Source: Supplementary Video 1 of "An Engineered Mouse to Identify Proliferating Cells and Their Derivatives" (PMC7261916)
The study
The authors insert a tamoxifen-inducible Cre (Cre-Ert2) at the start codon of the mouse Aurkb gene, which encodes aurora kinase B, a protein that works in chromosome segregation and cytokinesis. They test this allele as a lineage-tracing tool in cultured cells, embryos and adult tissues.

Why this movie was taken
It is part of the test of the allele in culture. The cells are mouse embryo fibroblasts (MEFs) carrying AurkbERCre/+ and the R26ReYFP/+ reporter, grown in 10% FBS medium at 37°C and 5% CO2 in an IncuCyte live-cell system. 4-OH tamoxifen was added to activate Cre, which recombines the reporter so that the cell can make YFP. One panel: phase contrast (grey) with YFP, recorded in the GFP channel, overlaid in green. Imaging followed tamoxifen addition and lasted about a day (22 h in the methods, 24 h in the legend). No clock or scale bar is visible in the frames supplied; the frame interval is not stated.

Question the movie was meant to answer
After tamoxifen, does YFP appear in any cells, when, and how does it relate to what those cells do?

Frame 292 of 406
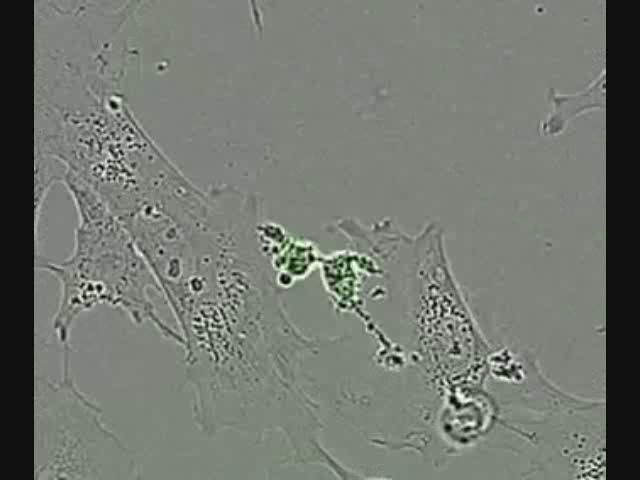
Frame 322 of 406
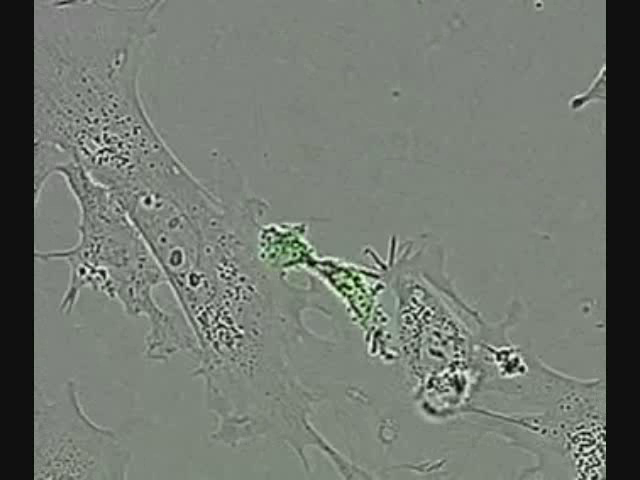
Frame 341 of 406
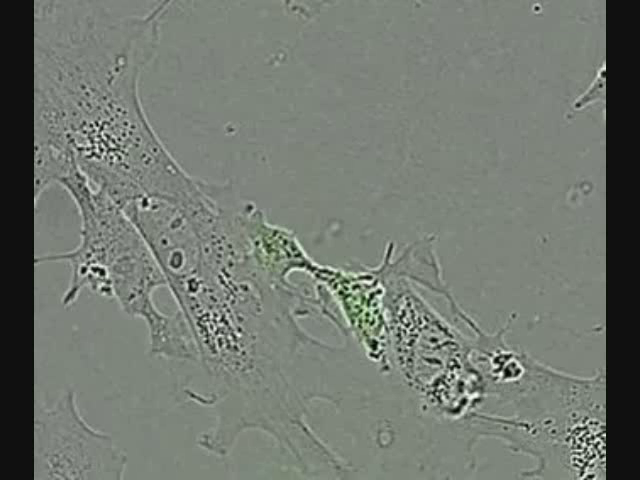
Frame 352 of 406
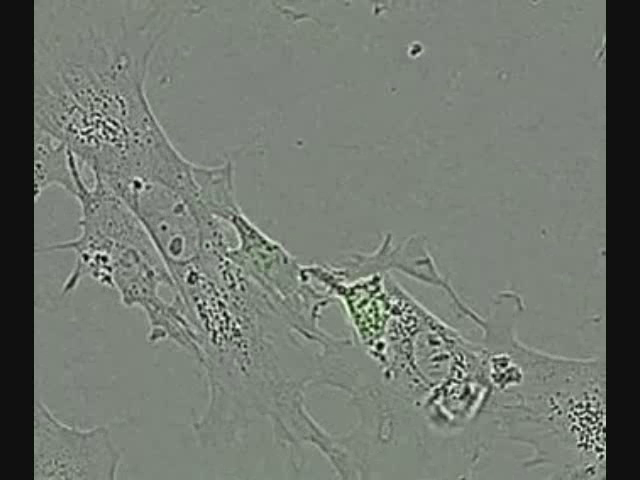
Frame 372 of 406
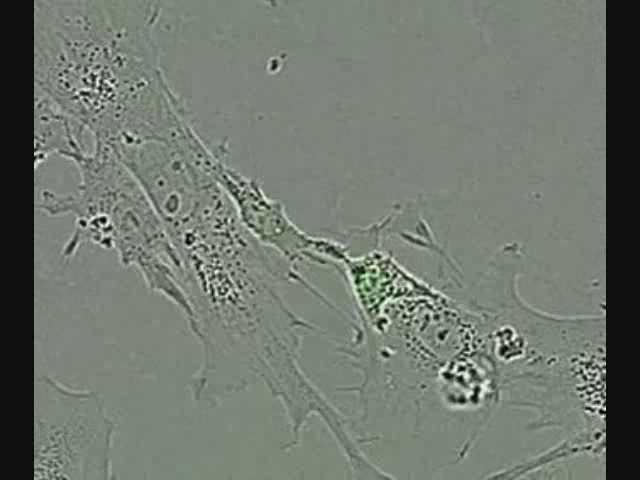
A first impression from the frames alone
Sister cells stay joined for hours by a granule-lined link that weakens, returns thicker and twisted, then thins to a beaded thread. Seen: after the neck appears (292), a dark link joins the halves. It looks broken at 352-359, returns as a beaded, then thick, twisted strand at 371-392, and ends as a taut thread with a dark bead at 406. With even playback this lasts about 6-7 h. Known: aurora kinase B restrains abscission, and an intercellular bridge normally thins as it matures. Inference: the bridge may have stayed open with organelles inside, been cut and then overlapped by two processes, or been delayed by chromatin in the bridge. Disrupting one Aurkb allele could matter in either direction. Thickening after an apparent break is the least expected part.

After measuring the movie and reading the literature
One sister-cell link gaps, then processes overlap
In the single fibroblast division filmed here, the two daughters stay in contact for about six hours, but a pale gap opens in the link at about the usual time for cell separation, and whether the later contact is a surviving bridge or overlapping cell arms cannot be told for certain from this movie.

First, what could not be tested: whether the two daughters share a membrane or cytoplasm. The movie has no membrane, tubulin or DNA channel, YFP in the link is too dim, and there is no control movie. Everything below concerns one division of one followed.

When a fibroblast divides, the furrow leaves a thin bridge that the crawling daughters stretch until it is cut or breaks. The first reader saw a link that lasts 6-7 h, weakens, returns thicker and twisted, and thins, and offered three explanations: an open bridge, a cut with overlap, or a chromatin delay, with possible Aurkb dosage effects.

The sequence is visible but sparse. The 406 frames contain 42 distinct images, about 32-35 min apart, so the event is 12 snapshots. The sisters stay in contact from image 31 to the end, about 6 h.

The link is dark and continuous in images 35-36. Image 37 has a pale stretch of 16 pixels against 2-3 before, stable in the sampled frames of its hold and to path jitter. It is not a proven break. Its rank depends on threshold, images 39, 40 and 42 have comparable gaps, and the bright rim across it is weak: above most blank substrate, below the strongest, and at background for about three pixels.

The 'return' is narrower than described. In images 38-40 the granules fill mainly the right half; the left daughter gives a smooth arm, and two lines lie side by side. In image 42 a thread reaches a dark bead whose size falls within that of other round dark blobs in the movie.

I favour separation near image 37 followed by overlap, at about 55%; an intact thin bridge is about 35%. The timing, 2.7-3.5 h after furrowing, is close to the 2-3 h reported for adherent human fibroblasts. The same cell's outward tail, which is no bridge, is equally dark and unbroken in 5 of 5 images, so granules and beads do not mark a bridge.

Cause is untested. Nothing here addresses Aurkb dosage; embryo protein is unchanged in heterozygotes. The source paper uses the movie for YFP timing and I found no discussion of the link; its midbody image is one fixed cell.

Long stretched links and traction rupture in fibroblasts are already published. What remains new is a gap-then-thicker sequence in one cell, which overlap can explain. Imaging every few minutes with a membrane marker would settle it.

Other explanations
(a) One uninterrupted bridge that lost visible granules at image 37 and was then stretched, about 35%. For: weak rim across the gap; taut thread and bead at 42. Against: rim falls to background for about 3 px; blunt tip; side-by-side strands. Slow separation under traction is itself known in fibroblasts.
(b) Delay from chromatin in the bridge, about 3%. Untested: no DNA channel.
(c) Effect of losing one Aurkb allele, about 3%. Untested: no wild-type movie, n=1; embryo protein level is unchanged in heterozygotes (Figure 3D).
(d) Cut, then true refusion or a new nanotube, about 2%. Untested; nothing requires it.
(e) Artefact alone, about 2%. The gap is stable within its hold and to path jitter, but a neighbour's edge supplies part of the apparent link in images 40-42.

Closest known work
Nearest opened: PMC5823655 (passages): human BJ fibroblasts; adherent cells 2-3 h; after suspension, up to 9 h, with traction rupturing the bridge. Same: daughters crawl apart with a stretched link for hours. Differs: human cells, prior suspension, midbody proteins lost.
PMC7142149 (opened): mouse tail fibroblasts mostly separate without ESCRT-III; Cep55-deficient neural progenitors stay joined several hours, up to 53 h. Differs: other gene; no gap-then-overlap described in the passages read.
PMC9730121 (passages): review of traction thinning and breaking bridges in Swiss 3T3 fibroblasts.
Abstracts only: PMC3411112, PMC8699595 (Aurora B delays abscission on chromatin bridges), PMC6997949 (nanotubes versus leftover bridges).
Left as new: only the sequence pale gap then thicker strand, in one sparsely sampled cell; not enough for a new finding.

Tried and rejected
Splices or repeated frames as cause of the gap: holds found, gap stable within its hold. A -25 threshold separated image 37 (5 px) little from images 35-36 (1-2 px), and gave image 42 the longest gap (10 px); I then tried -30, -40 and -50 and their order disagrees, so the -40 figures were chosen after seeing the data. Rim across the gap as a membrane test: inconclusive. Bead size as a midbody test: not distinctive. YFP continuity: too dim. First registration call failed on a software argument and was rerun. Literature searches for re-contact or re-opening of sister bridges gave no direct match, which does not prove absence. My first draft miscounted the sampled frames (six, not seven) and gave the overlap reading 65%; both are corrected here.

